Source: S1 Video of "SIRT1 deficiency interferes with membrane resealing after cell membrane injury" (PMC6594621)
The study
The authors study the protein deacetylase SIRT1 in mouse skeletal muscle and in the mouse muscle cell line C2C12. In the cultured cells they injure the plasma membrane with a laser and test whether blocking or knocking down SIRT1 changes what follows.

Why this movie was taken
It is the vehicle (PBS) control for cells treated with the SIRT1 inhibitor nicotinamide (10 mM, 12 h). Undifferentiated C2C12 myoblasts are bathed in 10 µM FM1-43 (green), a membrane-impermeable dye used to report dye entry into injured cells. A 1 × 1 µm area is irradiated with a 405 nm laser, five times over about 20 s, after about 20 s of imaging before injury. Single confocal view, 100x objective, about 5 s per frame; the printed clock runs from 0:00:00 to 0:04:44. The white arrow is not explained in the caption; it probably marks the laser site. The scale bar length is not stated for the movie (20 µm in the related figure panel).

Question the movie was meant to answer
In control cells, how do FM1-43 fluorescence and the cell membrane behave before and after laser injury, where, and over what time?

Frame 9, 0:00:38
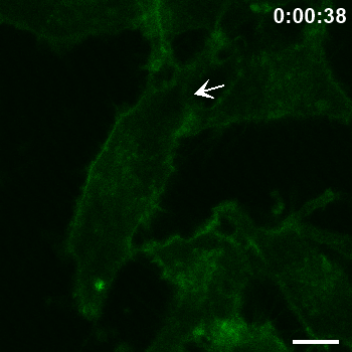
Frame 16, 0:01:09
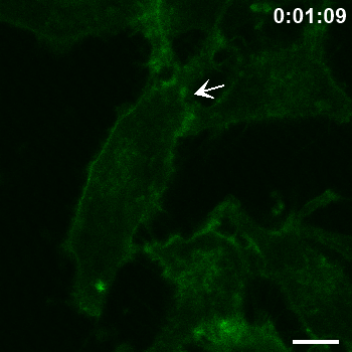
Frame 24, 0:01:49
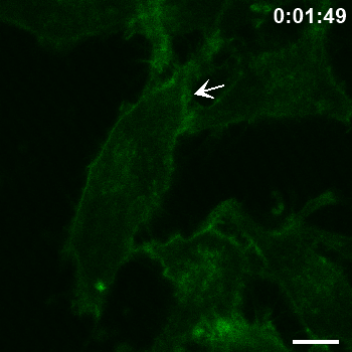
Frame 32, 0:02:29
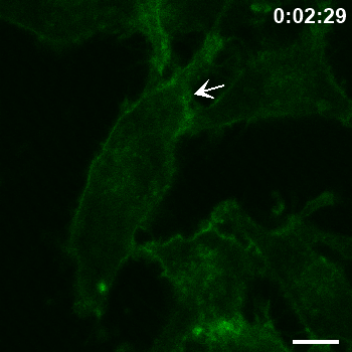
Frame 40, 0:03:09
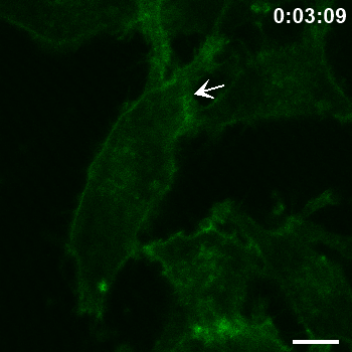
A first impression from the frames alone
A second membrane focus away from the laser spot: a bright crescent forms on an existing gap, which then narrows to a wedge. Seen: from about 0:49 to 1:14 the lower rim of this gap becomes a bright FM1-43 crescent while the first spot appears at the arrow. The gap then shrinks from about 1:24 and is only a wedge by about 2:29. Known: calcium entering at a wound can drive cortical actomyosin and exocytosis beyond the hole. Inference: the injured end may contract or extend membrane over a wider zone than the wound, partly closing a neighbouring gap. Part of the local dye gain would then be folded or added surface membrane instead of leak. The timing makes coincidence less likely but does not exclude it.

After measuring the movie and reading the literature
Bright rim lies inside the laser-affected patch
In one injured cell, a bright crescent of membrane dye is real but lies inside the patch dimmed by the laser and brightens about as many-fold as its surroundings, while the gap beside it narrows in two steps, the later one as a strand slides in from the opposite side.

This rests on one event in one cell, without sham irradiation, depth stacks or calcium and actin reporters, so cause is untested. In this control movie a myoblast is injured with a 405 nm laser in FM1-43. The first reader saw a crescent form on the rim of a gap, away from the laser spot, and the gap then narrow.

The crescent is there. Its signal drops from about 40 to 35 during the pulses, passes its starting level by frame 12 and reaches about 70 by frame 15. Drift is 0.2 px and distant regions are steady.

It is not remote from the laser. A dimmed patch appears during the pulses, centred 14 px from the crescent and 11 px from the spot at the arrow; both are dimmed. Bleaching by the laser cone is the likely cause, an inference. The patch then brightens. Against its starting level the crescent gains 1.6- to 2.0-fold, cytosol within 9 px about 2.0- to 2.15-fold and the spot 2.9-fold. The two crescent points are at the 42nd and 76th percentiles of the zone, the spot at the 99th. The gain is gone by about 60 px. An existing bright margin sharing a zone-wide gain is the simplest reading.

Several results resist it. The crescent reaches half its rise at about 49 s, cytosol at 53-55 s, the spot at 56 s; yet the left part of the same rim reaches it at 56 s, so 3 of 5 margin points lead and 2 do not. In S5 (DMSO) margins gain more than the interior at equal distance; in S2 (NAM) they gain less. A process above the gap, 39 px away and not dimmed, also gains.

The gap narrows, but earlier than described. Its area falls from about 210 to 111-123 px by frames 11-13, partly perhaps through dimming of its rim, holds to about frame 27, and reaches 66 px by frame 37. The lower rim moves up about 3 px at one of three columns and at most 2 px at the others. The later step is a strand sliding in from the upper left, apparently the neighbour's.

Margin brightening is seen near the wound in 2 of 2 comparable movies; a gap narrowing beside a brightened rim in 0 of 2. The paper's Fig 3 and passages describe dye entry, vesicles and a patch at the wound, not this rim. Membrane addition around wounds is known in endothelial cells, and laser-wounded myotubes recruit annexin from about 20 um away. What remains is modest: near the laser, this assay mixes recovery from dimming, margin labelling and leak.

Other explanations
1. Injured cell contracts or adds folded membrane at its edge, closing the gap (first reader): about 20%. For: crescent points gain early, end 1.6-2.0 fold above start, and S5 margins gain more than interior; lower rim shifts up about 3 px at one of three columns. Against: fold gain ordinary for the zone; at two of three columns the shift is at most 2 px; later closure comes from the other side; gap narrowing beside a brightened rim in 0 of 2 other movies. Contraction and added membrane are untested.
2. Ordinary movement of neighbouring cells explains the late narrowing: about 50% (can be true with the best explanation). For: in S5 a gap well away from the wound also narrows without rim gain; uninjured lower cells ruffle, ratio up to 1.48. Against: the early step coincides with the laser series, and the process above the gap brightens from then on.
3. Local focus or height change: about 10%. Against: distant areas stay steady. For: one plane cannot exclude it at the injured tip.
4. Threshold, haze and dimming effects on gap area: certainly contribute; they may make up part of the early step.

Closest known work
Nearest, PMC11672324 (opened, passages): in endothelial cells, wounding triggers early-endosome exocytosis with membrane deposited at and around the wound and in nearby peripheral parts, then endocytosis near the wound. Same: membrane response wider than the hole. Different: cell type, markers. Left as new: only that the dye gain at a myoblast margin bordering a gap is visible in this assay, in one cell.
PMC8877144 (opened, passages): annexin A4 recruitment starts about 20 um from a laser wound in human myotubes. Different: protein, not membrane dye.
PMC7432481 (opened, passages): FM1-43 rise in laser-injured myoblasts read as dye binding internal membrane; the passages hold no rim analysis.
PMC6636100 (opened, passages): laser-wounded HeLa cells repair with uniform actin polymerisation and no contractile array.
PMC7226253 (opened, passages): FM1-43 enters at a Dictyostelium wound and spreads; its authors tested and excluded bleaching for their dark spot.
PMC4546166 (opened, passages; not informative). PMC5696365 (abstract opening only): annexin curvature and constriction at wound edges.

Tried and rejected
Fixed-threshold gap areas were set aside because haze rises; frame-adjusted ones fail when the gap joins the outside background. Rim-versus-interior by mask had no rim pixels within 24 px in the main movie, so it does not test the crescent. In S2 the automatic dimmest point fell on a far margin, so its centre was set by hand and its ring values are rough. S9 was saturated in the view and not pursued. The literature search for gap closure by a neighbour after single-cell injury found no match; that is one query, not proof of absence.

